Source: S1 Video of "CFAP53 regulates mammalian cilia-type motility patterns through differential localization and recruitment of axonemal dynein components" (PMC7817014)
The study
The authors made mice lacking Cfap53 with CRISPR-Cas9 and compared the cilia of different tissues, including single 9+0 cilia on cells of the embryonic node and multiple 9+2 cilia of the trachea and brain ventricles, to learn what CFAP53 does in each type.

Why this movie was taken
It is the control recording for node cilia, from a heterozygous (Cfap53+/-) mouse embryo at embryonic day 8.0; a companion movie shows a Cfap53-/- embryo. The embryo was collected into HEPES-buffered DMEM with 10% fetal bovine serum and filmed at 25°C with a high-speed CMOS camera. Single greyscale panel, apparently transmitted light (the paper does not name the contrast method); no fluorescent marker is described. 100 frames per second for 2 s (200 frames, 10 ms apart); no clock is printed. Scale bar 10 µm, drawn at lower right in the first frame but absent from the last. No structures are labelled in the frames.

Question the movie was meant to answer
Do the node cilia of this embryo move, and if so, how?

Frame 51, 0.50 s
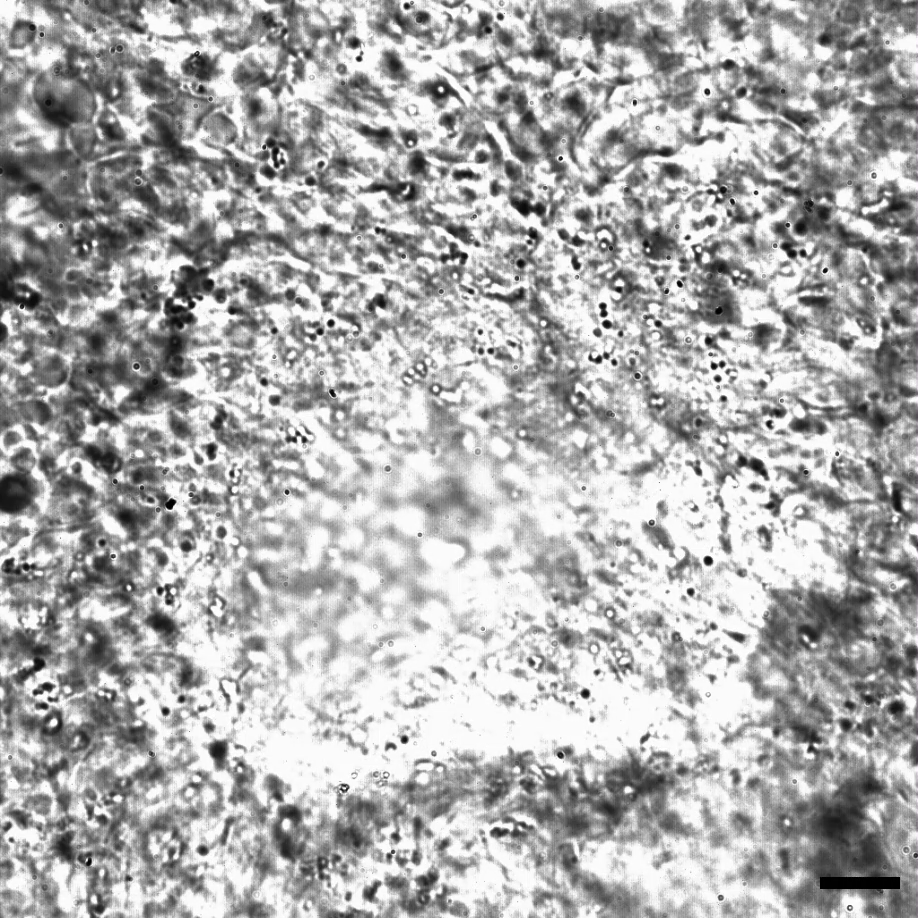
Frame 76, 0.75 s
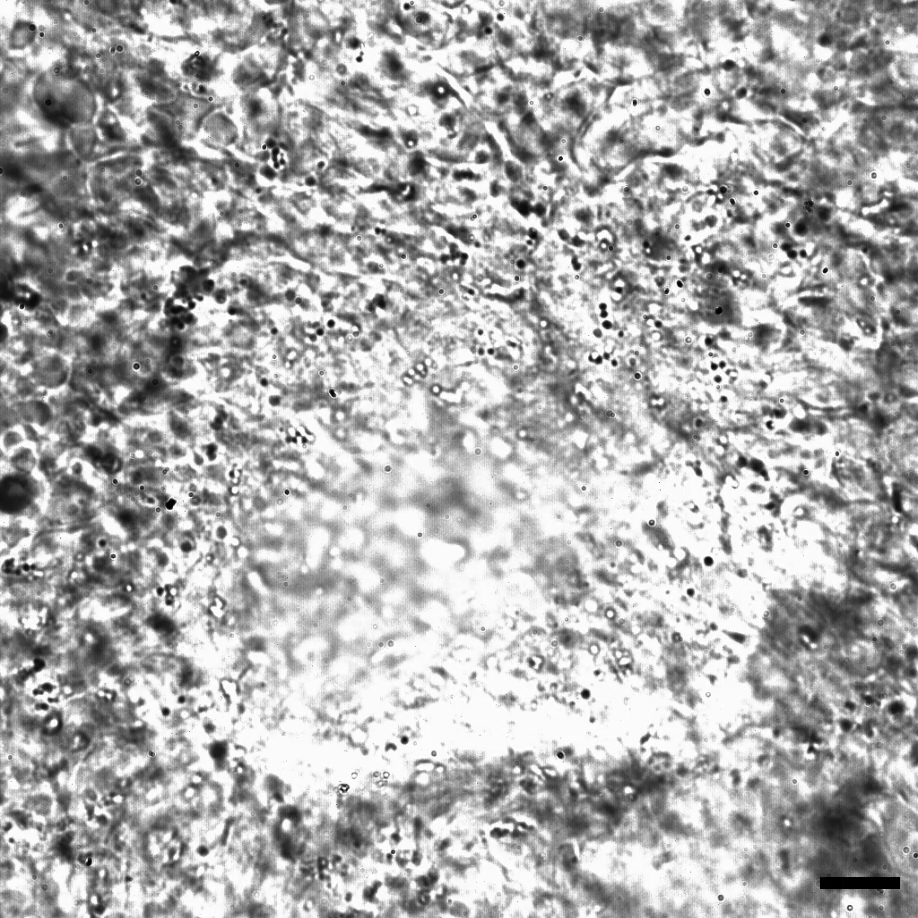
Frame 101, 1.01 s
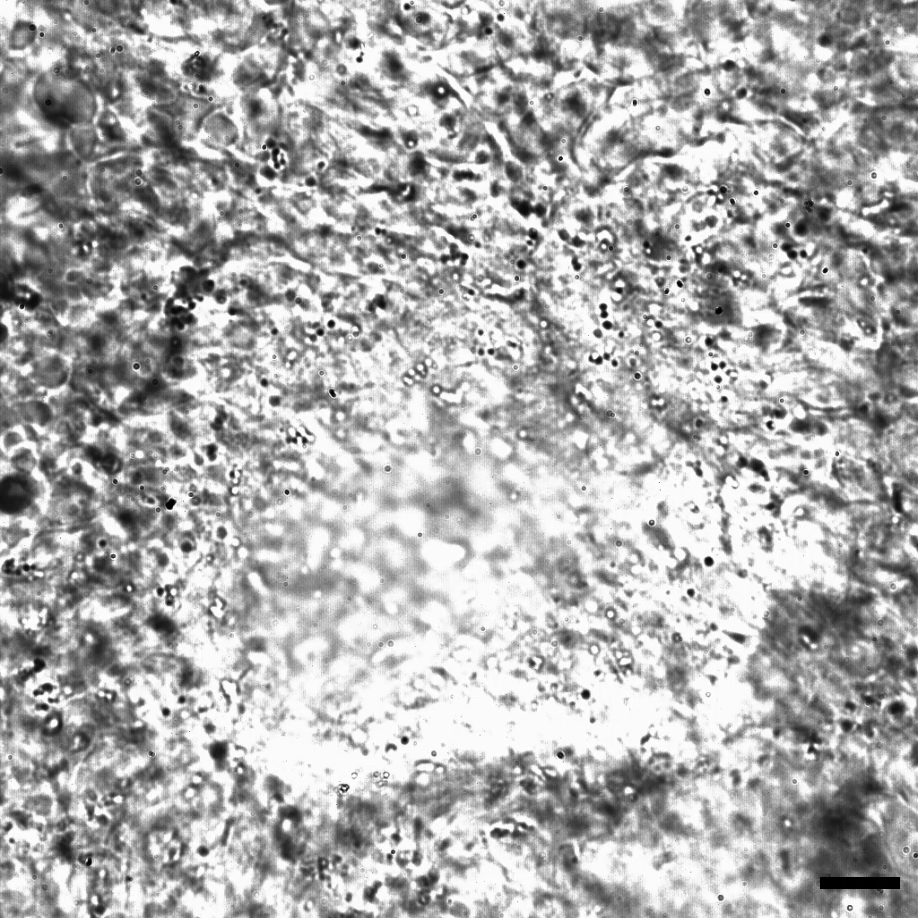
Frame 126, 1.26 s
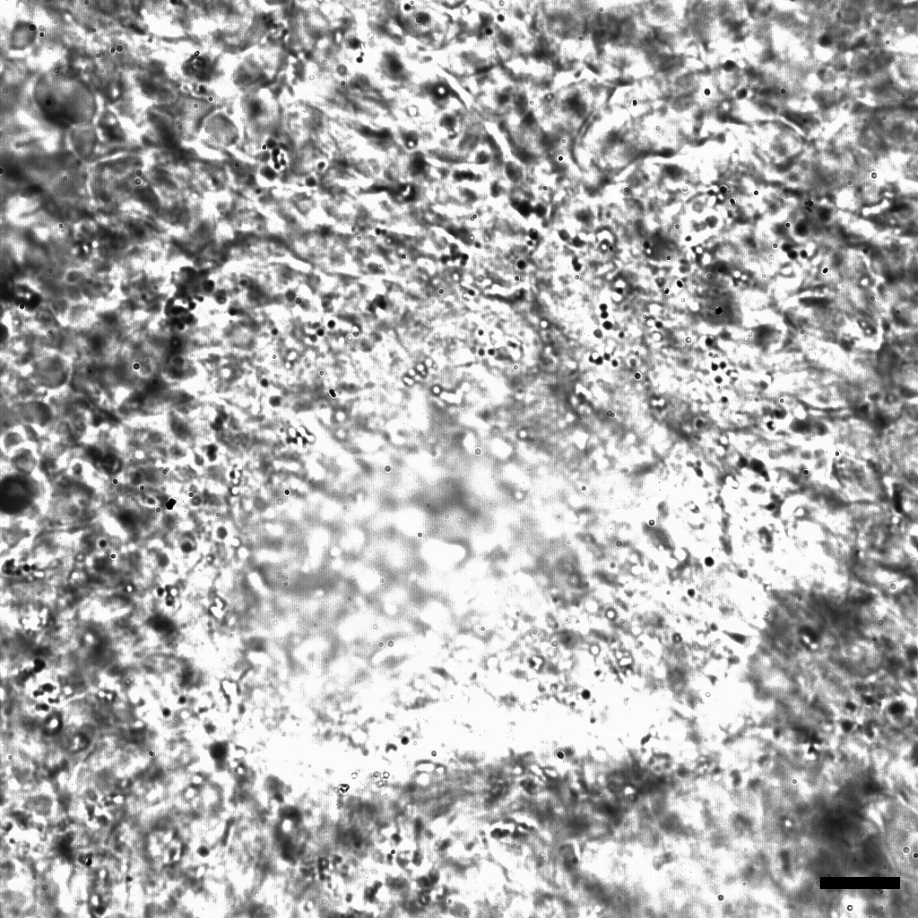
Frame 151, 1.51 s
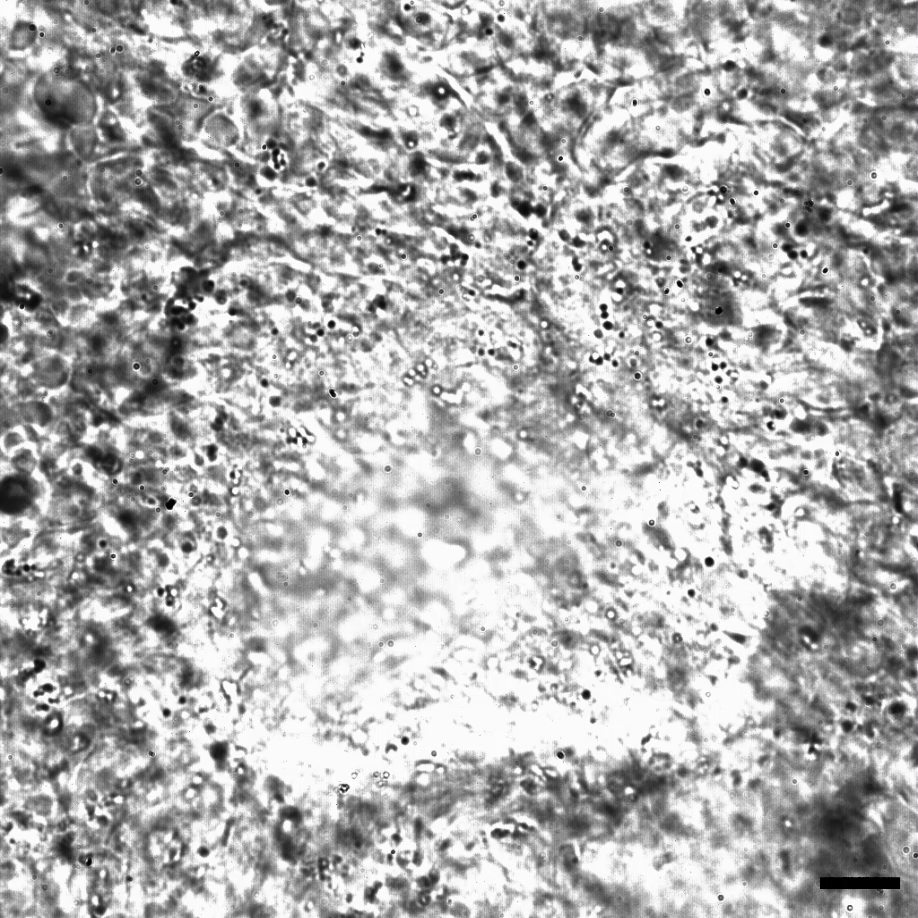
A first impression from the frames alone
The border cilium turns steadily in the opposite sense to nearly all pit cilia. The notes tracked this cilium turning counterclockwise as displayed at 8 to 9 Hz, while 25 of 26 other spots with a clear circular path went clockwise. Node cilia are known to turn in one sense seen from outside the ventral surface, a handedness thought to come from the chiral axoneme. A gentle slope would distort the projected path but should not reverse it. Reversal by geometry needs the cone axis to point away from the viewer, as on an overhanging rim. Otherwise the axoneme itself would have to rotate backward, which would be unusual. The contact sheets are too sparse to re-measure the direction, so this rests on the frame-by-frame notes.

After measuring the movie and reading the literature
One rim cilium circles against its neighbours
In the left-right organiser of one control mouse embryo, one cilium at the pit's rim circles counterclockwise on screen while all 19 others tracked go clockwise; with one focal plane the film cannot say whether it truly turns backward or is seen from behind.

Two tests that the reading needs could not support it. Which end of the cilium is deeper cannot be measured in a single focal plane, and repetition cannot be tested, because the only other node movie is an immotile knockout. The cause is therefore untested.

Node cilia break left-right symmetry because they whirl one way, clockwise seen from the ventral side. The first reader claimed that one cilium at the pit border goes the other way in this control embryo. On screen, it does.

The cilium pivots at about (266,681), at the lower-left rim. Single frames show a dark shaft that points up, shrinks to an end-on dot, reappears below, swings right and returns to the top. A turn takes about 11.6 frames, so frame rate cannot reverse it. From frame 41 to 200 it makes 12.8 counterclockwise turns, with 150 steps in that sense and 9 against. All 19 other cilia tracked the same way go clockwise, two weakly. An index on centred spots gives 19 to 1, with none of 150 background windows passing. That index flips sign off-centre, and one-polarity centroids were noisy, so the direct tracking carries the claim.

"Steadily" holds only after frame 41. Earlier, the cilium starts counterclockwise, then wavers and briefly swings the other way, making 1.3 turns where about 3.4 were due.

The ordinary account is geometry: on an overhanging lip, a normal cilium would be seen from behind. The path seems to surround the pivot, which would require the cilium to point well into the depth, not just past horizontal. Two other rim cilia are clockwise. Its dark dot hints at a different height from its neighbours, but another clockwise cilium has a dark dot too.

I also tested whether the overlapping clockwise neighbour drives it like a gear. Their phase-locking is 0.87, but this cilium scores equally with two distant cilia, and 7 of 146 distant pairs do as well. Locking is not shown.

The paper reports only motile versus immotile; Fig 2F plots motion marks without direction, and S1 Fig gives length only. The papers I opened state clockwise rotation without this exception in the passages found; two likely papers were not open, so absence is weak evidence.

The observation is solid but single: 1 of 20 tracked cilia in one embryo. I favour geometry at about 58% and true reversal at about 25%. A focal series at this rim would decide.

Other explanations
1. True reversed rotation of the cilium, from any cause: about 25%. For: path surrounds the pivot; sense wavers in time before f41. Against: 19 of 20 others share one sense; no focal data; no backward-running node axoneme is known to me.
1a. Reversal by gear-like entrainment to the clockwise neighbour at 301,667 (about 4 points of that 25%). For: the two overlap and sweep upward together in the shared sector; phase-locking value 0.87 after f41, still 0.82 with non-overlapping halves. Against, and it fails the control: this cilium scores as high with two distant cilia (0.86 at 438,500; 0.84 at 533,518); 7 of 146 distant pairs match or beat 0.82; among distant pairs within 0.3 Hz values of 0.8-0.9 are common; the phase still drifts by about 0.3 cycle. It was also counterclockwise in f1-9.
2. Distorted by contact with the rim, membrane or debris: about 14%. For: irregular strokes f9-36. Against: regular full turns afterwards.
3. Artefact (aliasing, registration, two cilia read as one, particle): about 3%. Against: 11.6 frames per turn, one shaft visible in successive frames and separable from its neighbour, fixed pivot, clockwise results from the same tracker.

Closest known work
Nearest opened: PMC3866868: wild-type mouse node cilia beat clockwise seen ventrally; same baseline, no exception in the passages found. What is left as new is one counter-turning cilium, on screen, in one heterozygous embryo. PMC2814853 (opened): clockwise node cilia with posterior position and tilt. PMC4980428 (opened): cilia clockwise from tip to base; roof and floor cilia of the zebrafish Kupffer's vesicle give opposite vortices in one frame, the geometric explanation in principle, by model. PMC4113993 (abstract in search only): flagella synchronise through fluid. PMC1180513 and PMC5544430 could not be opened.

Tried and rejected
Gear-like locking to the neighbour: not above chance once compared with distant pairs. Phase-vorticity index: too weak. Mode index on a grid: sign flips off-centre. Single-polarity centroids everywhere: noisy, 10 of 52 counterclockwise in dark signal, replaced by direct winding. Depth from contrast (bright = deeper): not a safe rule, because of the dark-pivot clockwise cilium at 586,582. Bright arc at the tip first taken as a defocused tip: it is the neighbour's shaft. One long cilium based at 301,667: rejected, shafts separate in most frames.

